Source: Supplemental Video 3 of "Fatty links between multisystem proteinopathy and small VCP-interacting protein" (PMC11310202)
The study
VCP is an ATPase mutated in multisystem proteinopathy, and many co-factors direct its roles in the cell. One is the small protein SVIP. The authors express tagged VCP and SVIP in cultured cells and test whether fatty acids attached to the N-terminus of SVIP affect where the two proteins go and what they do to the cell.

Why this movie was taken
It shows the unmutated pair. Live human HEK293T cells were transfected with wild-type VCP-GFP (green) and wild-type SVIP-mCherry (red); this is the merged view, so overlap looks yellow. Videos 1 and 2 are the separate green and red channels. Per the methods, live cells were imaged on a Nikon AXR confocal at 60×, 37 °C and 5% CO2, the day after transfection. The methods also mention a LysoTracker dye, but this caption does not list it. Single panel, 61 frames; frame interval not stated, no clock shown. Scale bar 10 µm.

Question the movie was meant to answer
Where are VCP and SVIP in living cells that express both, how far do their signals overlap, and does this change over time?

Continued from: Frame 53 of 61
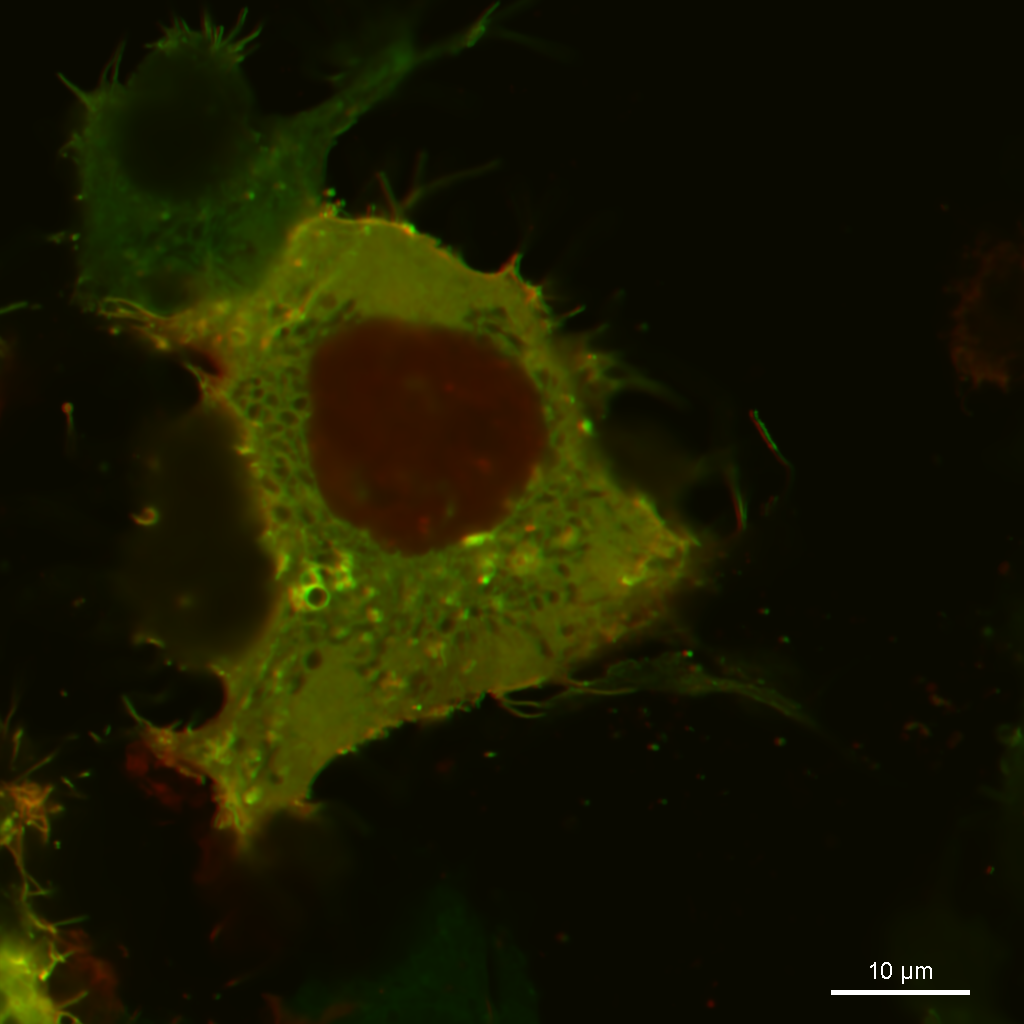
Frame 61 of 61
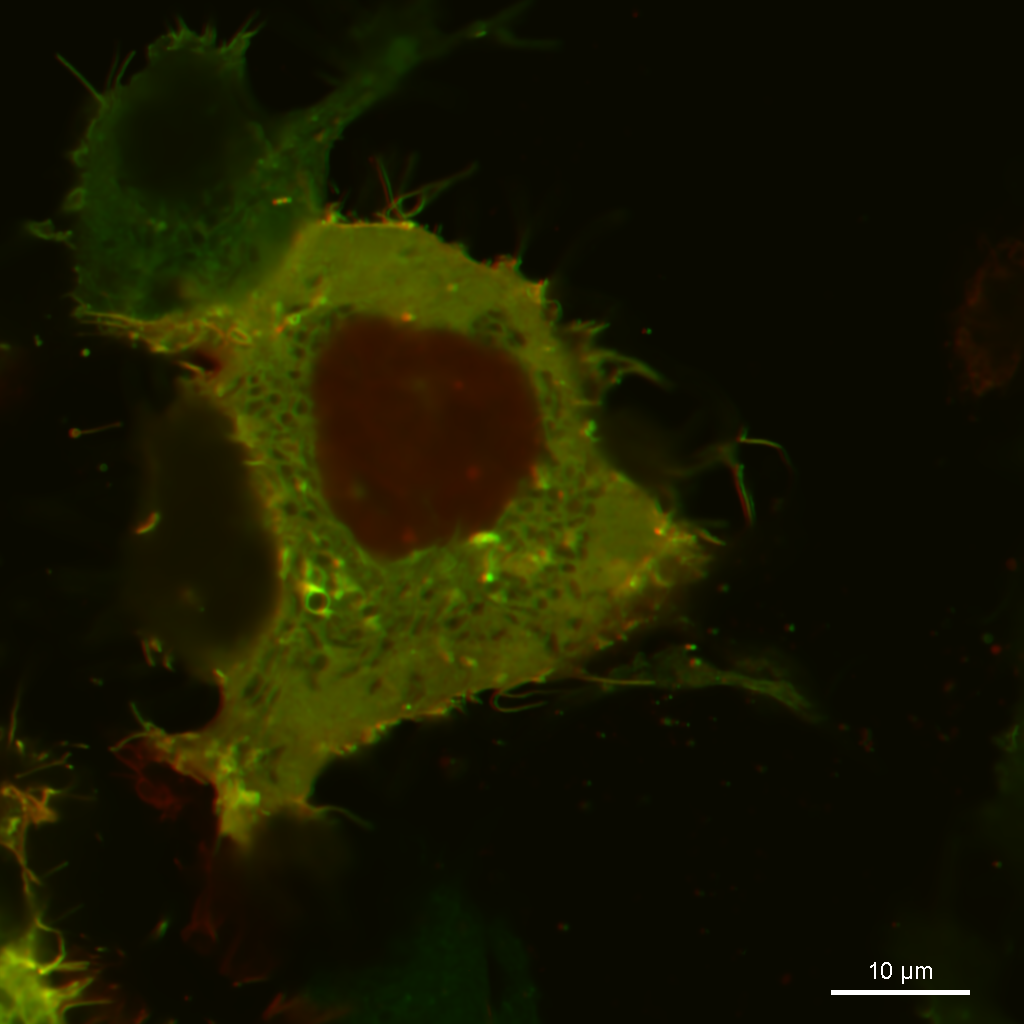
VCP and SVIP stay together on the sharp vesicle near the concave edge, whose rim, dark lumen and diameter of about 1.6 µm hardly change through frame 61. Its faint companion shows a ring again at frames 58–60, clearest at frame 59, still touching and in about the same relative position. This is probably the same vesicle returning to focus, which argues against coat loss or fusion, although its identity during the faint frames is not certain. Other bright membranes around the pair thin out.

The patch at the lower nuclear margin also persists, while many puncta in the lower cytoplasm disappear and elongated dark organelles, probably mitochondria, stand out more. A drifting focal plane probably contributes, so this is not good evidence of coat loss. A thin line carrying both proteins, already present at frame 53, lies between the nucleus and the dim neighbour, is longest around frame 56 and then breaks into shorter pieces; it may be a tubule or membrane fold.

VCP also appears on fine threads that enter the nucleus from its lower margin at frames 55–60. They are probably infoldings of the nuclear envelope with a cytoplasmic core, a structure known in many cultured cells (PMC9243388). The rest of the nucleus remains poor in VCP, about 15% of the nearby cytosol against 7% at the start, a small rise better explained by the focal shift than by import.

Over the whole movie, the pair shares cytosol and vesicle membranes, SVIP signal remains in the nucleus, and membranes rearrange without net recruitment. Overlap alone does not prove binding or acyl-dependent recruitment.

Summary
VCP is an ATPase that extracts and unfolds proteins. Its co-factor SVIP binds it and, in other work, is fixed to membranes by N-terminal fatty acids. Here both proteins share the cytosol and concentrate on perinuclear vesicles from frame 1. Rims with dark lumens (frames 16, 48 and 61) place them at the limiting membrane. The vesicles are probably endolysosomes: in HeLa cells, SVIP overexpression draws VCP to juxtanuclear lamp1-positive vacuoles (PMC3164199). VCP stays low in the nucleus, whereas SVIP-mCherry signal there is about 70% of the nearby cytosol.

Most vesicles regroup, but two touching ones near the concave edge can be followed from about frame 16 to 51, with separate lumens and centres about 1.3–1.5 µm apart, while a bright mass builds beside them by frame 32. One then dims, and a ring in its place returns at frames 58–60; the other, 1.6 µm wide, lasts to frame 61. This favours tethering, with no demonstrated fusion. Tubules are present from the start, come and go, and are longest at frames 33–36. A shifting focal plane probably explains many losses, including those after frame 49. VCP-positive threads in the nucleus at frames 55–60 are probably infoldings of its envelope. The cell stays attached, and neither protein clearly shifts between compartments.

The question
The movie answers it largely. Once the fixed offset of about 0.3 µm between channels is removed, VCP and SVIP levels match closely across the cell (pixel correlation about 0.91 in frame 1 and 0.83 in frame 61), although shared cytosol accounts for much of this. Both line the same vesicle rims, at roughly twice their cytosolic level. They differ at the cell edge, where SVIP is modestly enriched, and in the nucleus, where VCP is only 7–15% of its nearby cytosolic level. The share of each protein on bright membranes in this plane falls together, from about 8–9% to 3–4%, mostly after frame 49 as focus drifts, so recruitment does not rise.

Overlap does not show binding, and vesicle identity is unmarked. This movie has no unacylated SVIP. In the companion movie with SVIP-G2A, which cannot be myristoylated, both proteins are diffuse and the vacuoles are dark without bright rims, consistent with acyl-dependent recruitment, although those are other cells at other brightness. The unstated interval prevents rates being given.

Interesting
1. VCP-GFP is kept out of the nucleus (frames 1 to 61), although endogenous VCP is cytoplasmic and nuclear in HeLa cells (PMC3164199). In the SVIP-G2A companion it is equally low there, so exclusion does not need acylated SVIP; the tag, expression level or other co-factors could contribute. Confidence is moderate. Test with VCP-GFP alone, a DNA stain and endogenous VCP staining.

2. Two coated vesicles touch for at least 35 frames without merging, and one keeps its coat and 1.6 µm size to the end (frames 16–61). They may be swollen endolysosomes whose fusion or fission is impaired, perhaps by overexpression. Persistence is fairly certain, cause and identity uncertain. Test with LAMP1, LysoTracker, z-stacks and graded expression.

3. A neighbour at the field's edge with little VCP-GFP shows SVIP along its border (frames 1, 16 and 32). SVIP may reach the plasma membrane without abundant tagged VCP, though endogenous VCP is probably present. Confidence is moderate to low. Test acylation-site and VCP-binding mutants with a plasma-membrane marker, with and without VCP depletion.

